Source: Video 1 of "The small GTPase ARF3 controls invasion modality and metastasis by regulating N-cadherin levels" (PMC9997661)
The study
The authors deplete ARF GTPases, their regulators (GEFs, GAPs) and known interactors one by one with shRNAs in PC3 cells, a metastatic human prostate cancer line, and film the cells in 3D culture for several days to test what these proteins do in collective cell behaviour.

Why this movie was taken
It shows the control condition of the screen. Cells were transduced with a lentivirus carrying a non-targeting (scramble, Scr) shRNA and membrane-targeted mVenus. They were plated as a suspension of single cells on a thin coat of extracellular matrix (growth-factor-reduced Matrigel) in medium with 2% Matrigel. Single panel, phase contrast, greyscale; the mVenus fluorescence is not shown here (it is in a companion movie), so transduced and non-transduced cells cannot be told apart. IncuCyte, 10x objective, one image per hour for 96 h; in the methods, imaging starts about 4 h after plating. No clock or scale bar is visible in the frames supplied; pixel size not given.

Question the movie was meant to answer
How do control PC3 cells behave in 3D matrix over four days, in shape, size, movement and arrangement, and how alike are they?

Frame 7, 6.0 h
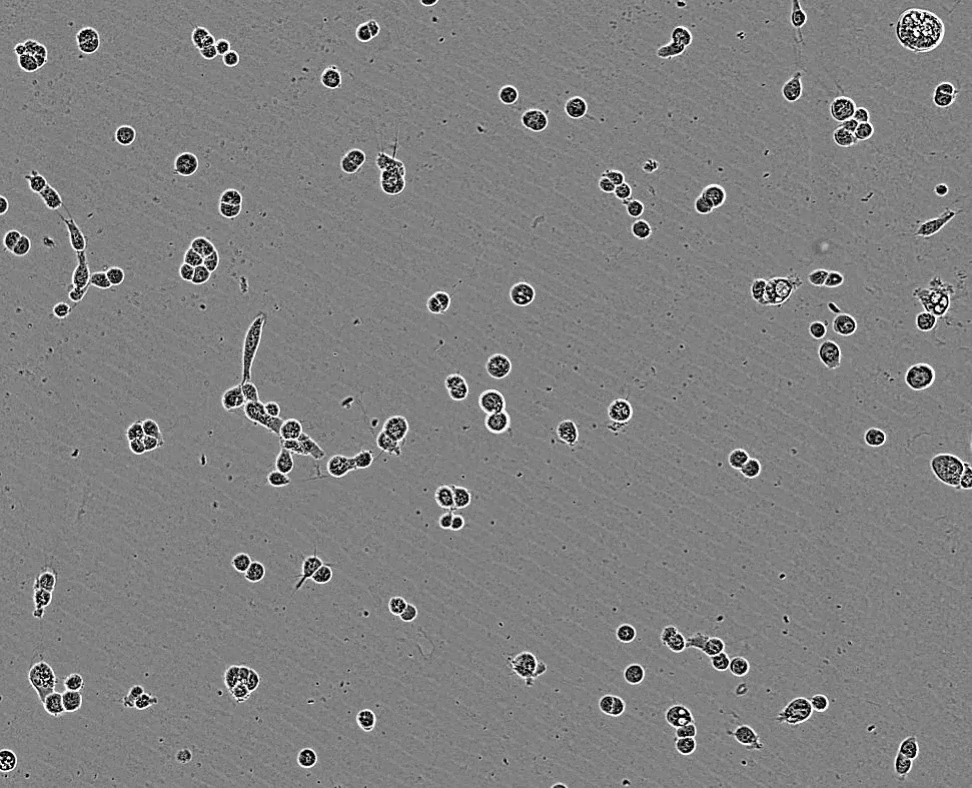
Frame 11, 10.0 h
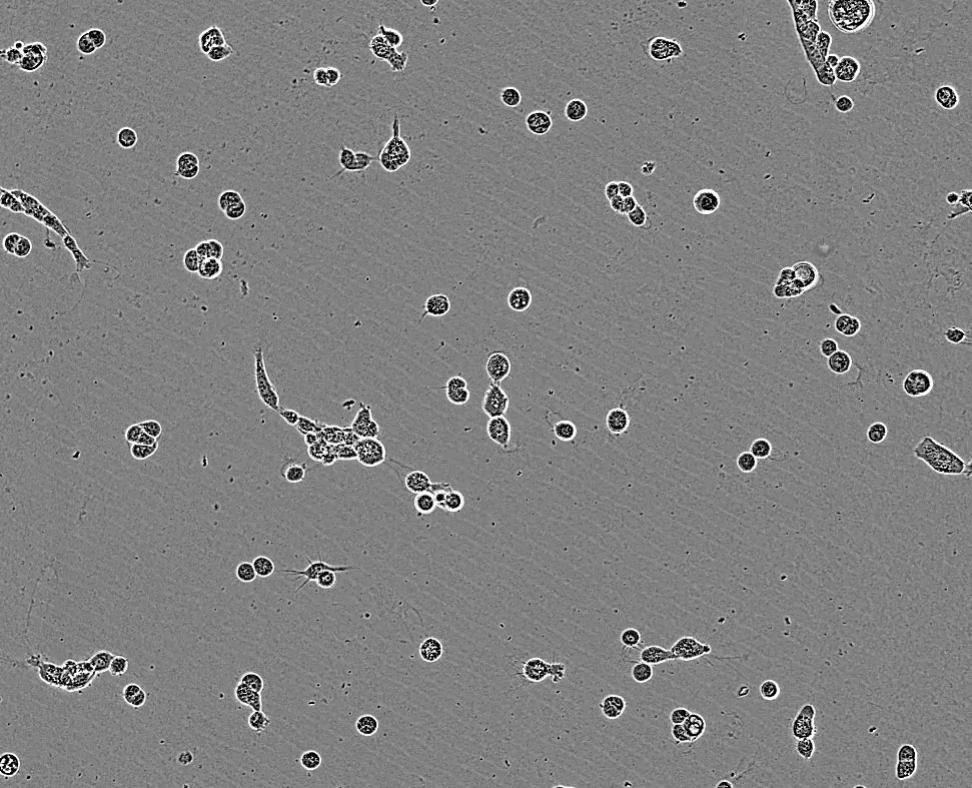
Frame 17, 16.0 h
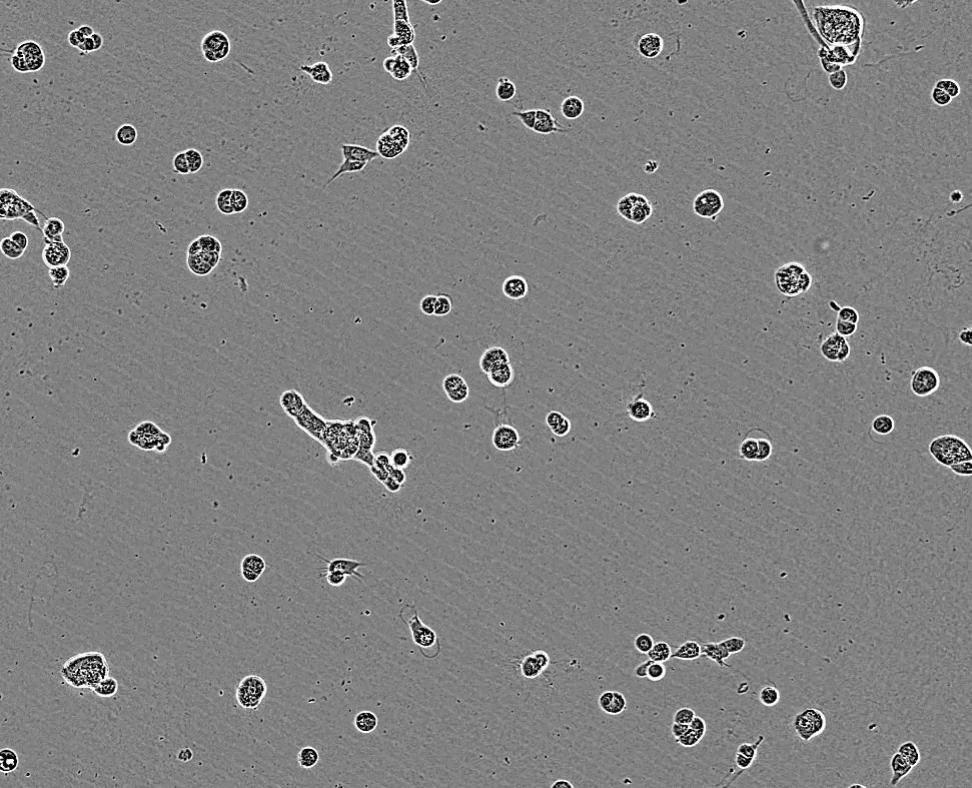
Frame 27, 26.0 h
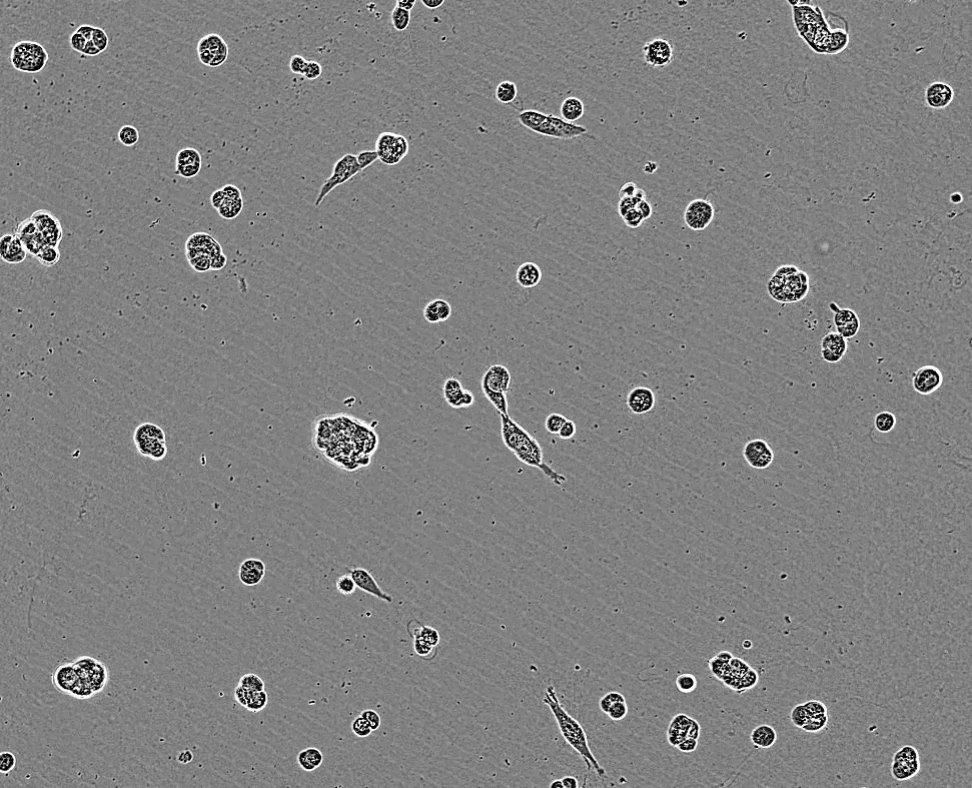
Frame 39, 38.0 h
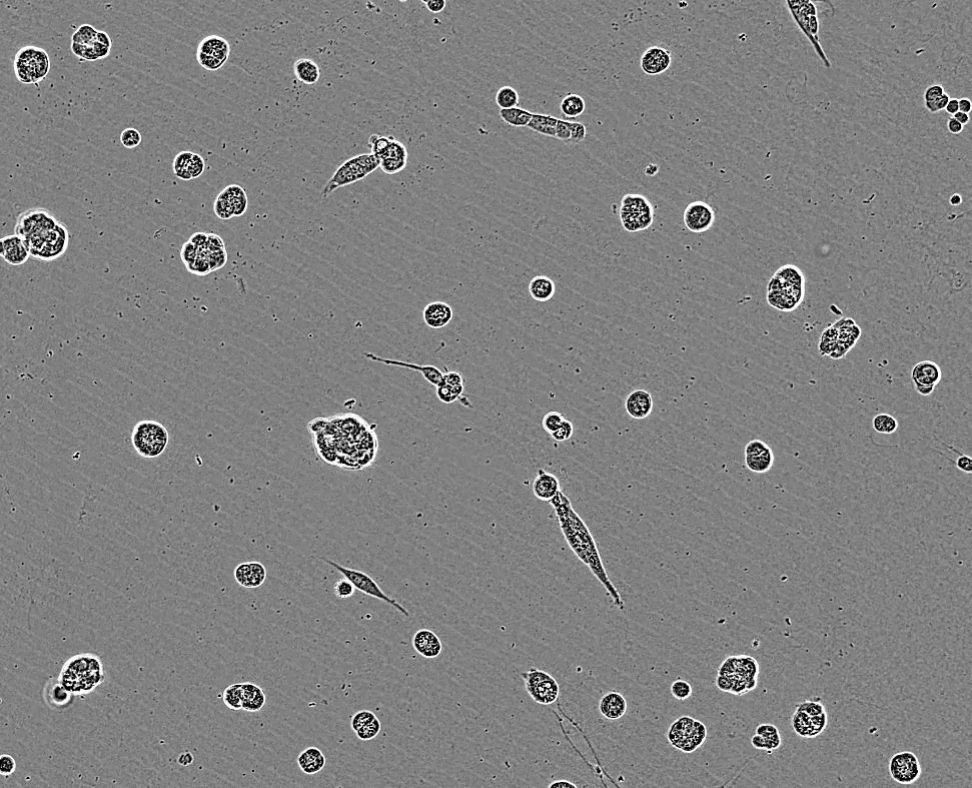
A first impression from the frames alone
Fate inversion: the most motile early chains end as the roundest masses, while early stationary cells make the late sheets and invasive bodies. Seen: three conspicuous early chains or cords (central, left-edge and lower-left, about 5-16 h) contract by about 26 h into compact masses, and all three are still compact and mostly rounded at 95 h. The six-cell group present at 0 h is also still a smooth dome inside the fused upper-left trio. In contrast, the stationary three-cell group at left becomes a flat polygonal sheet, and a long-round group right of centre becomes the spread body. Inference: how a group was built, by aggregation or by growth in place, may set its later balance of cohesion and matrix adhesion, so early motility would not predict late invasion. Possible causes are cell number, height above the gel, sorting of the most adhesive cells into aggregates, or delay. The upper-right chain stays motile throughout and is a counterexample. The sample is only a few groups in one field, and other groups are not traced one by one.

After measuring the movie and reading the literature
Early cell chains do not reverse their fate
Three early chains of prostate cancer cells did pull together into balls that were still compact after four days, but counted over this one field, merged or early-moving groups did not end rounder than groups that sat still.

PC3 cells plated singly on Matrigel are mobile at first: within hours many elongate, collide and join. The first reader saw three chains pull into balls, saw quiet spheres become sheets, and proposed that fate inverts.

The decisive test, many wells with marked origins and matched sizes, cannot be run here: movie V2 is the Venus channel of the same field. The test that could be run, on this field, gave no support.

The single histories are mostly right. The central chain is compact by 26 h and round at 95 h (circularity 0.86). The left-edge and lower-left cords also stay compact, though one is cut by the frame and absorbs a sphere and the other touches a flat neighbour. The quiet left group stays domed to about 70 h, then flattens threefold.

The contrast fails. The right-of-centre 'stationary' body is an aggregate that rounds up and then invades. A lower-right chain compacts and then protrudes. The longest spindle began as a motile column of joined cells, and the upper pair and upper-right chain stay elongated.

Over the field, 6 of 9 aggregates and 17 of 22 in-place groups were round at 69 h (p=0.66), and 2 of 6 against 7 of 12 at 95 h (p=0.62). Using each group's last unfused frame, with three origins corrected by eye, it was 4 of 12 against 16 of 27 (p=0.18). Early irregular shape went with less round late shape (rho +0.51, n=27), opposite to inversion, though much of this is size (+0.20, p=0.32 after control).

Some measurements favour the reader. Four of five compacted chains keep a compact body to 95 h, while early-compact groups fall from 12 of 13 round at 69 h to 5 of 9 at 95 h. Quiet groups do spread late; they simply do not do so more than aggregates in these counts. Small n, mis-assigned fast cells and selective loss by fusion mean a weak effect is not excluded.

Most of this is known. The paper says acini keep or cycle between shape states, plots Spread rising late in controls (Fig. 2B), shows this sheet in Fig. 1E and, in Fig. 1H row c, an irregular group rounding and then spreading. The nearest paper, Traject3d, reports state switching and merging in the same assay but leaves merged objects out.

Seen: chains collapsing and remaining compact. Untested: why. A size, height or delay effect in large compacted clusters is a guess from one field.

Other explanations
1. True origin effect, aggregation giving lasting cohesion. For: 4 of 5 compacted chains. Against: 4/12 aggregates v 16/27 in-place groups round at their last unfused frame, p=0.18 in the opposite direction. About 7%. 
2. Cluster size. For: the named masses are among the largest compact ones at frame 27 (3149, 2714, 1986 px2). Against: over the field area goes with lower circularity, rho -0.43, p=0.015 at frame 70, partly because large elongated groups are included. About 25% as a contributor. 
3. Height above the gel. For: central mass is blurrier in Venus than the sheet at frame 27 (0.078 v 0.140). Against: brightness confounds this, the values converge by frame 96 (0.075 v 0.086), and phase rim brightness does not predict shape (rho +0.29, p=0.12). About 20% as a contributor. 
4. Delay only. For: short protrusions on the central mass at frame 96. Untested beyond 95 h. About 40% for that mass. 
5. Drift or splice artefact: rejected. 
Contributors can overlap, so these do not sum to one.

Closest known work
Nearest: PMC9463449 (Traject3d, opened). Same PC3 assay and group: states oscillate, non-motile spheres stay distinct, motile or elongated objects may eventually merge. Differs: objects newly formed by merging are left out of trajectories, so origin is not tested. 
PMC7955138 (Nacke 2021, opened): PC3 invasive chains come from single cells that first form spherical aggregates; this covers quiet spheres becoming late invasive bodies. 
PMC4366230 (opened): tumorigenic aggregates coalesce through contracting cell cables, over weeks, in other lines. 
PMC5338862 and PMC2364090: not opened, abstracts only. 
Left as new: only the sight of individual early chains collapsing to lasting compact masses in this field; no test of origin against late invasion was found in a limited search.

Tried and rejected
Rim brightness as height proxy: no significant relation. Venus as clonality test: inconclusive; the left sheet group shows a bright cell beside a dim one at frame 1, so in-place origin is not proven. Drift as cause: rejected. Frame 70 as sole readout: insufficient, because the sheet itself still reads 0.90 there, so frames 86, 91, 96 and the last unfused frame were added. Limits: fast cells are missed by overlap linking, so 'in place' includes some aggregates; I corrected three by eye (lower-right body, two upper-left groups). Low solidity also catches touching still cells. Fusion cuts unfused n from 39 (frame 55) to 18 (frame 96), and may remove spreading groups selectively. Left-edge cells leave and re-enter the frame. Thresholds were set after seeing the data; p values are not corrected for multiple tests.

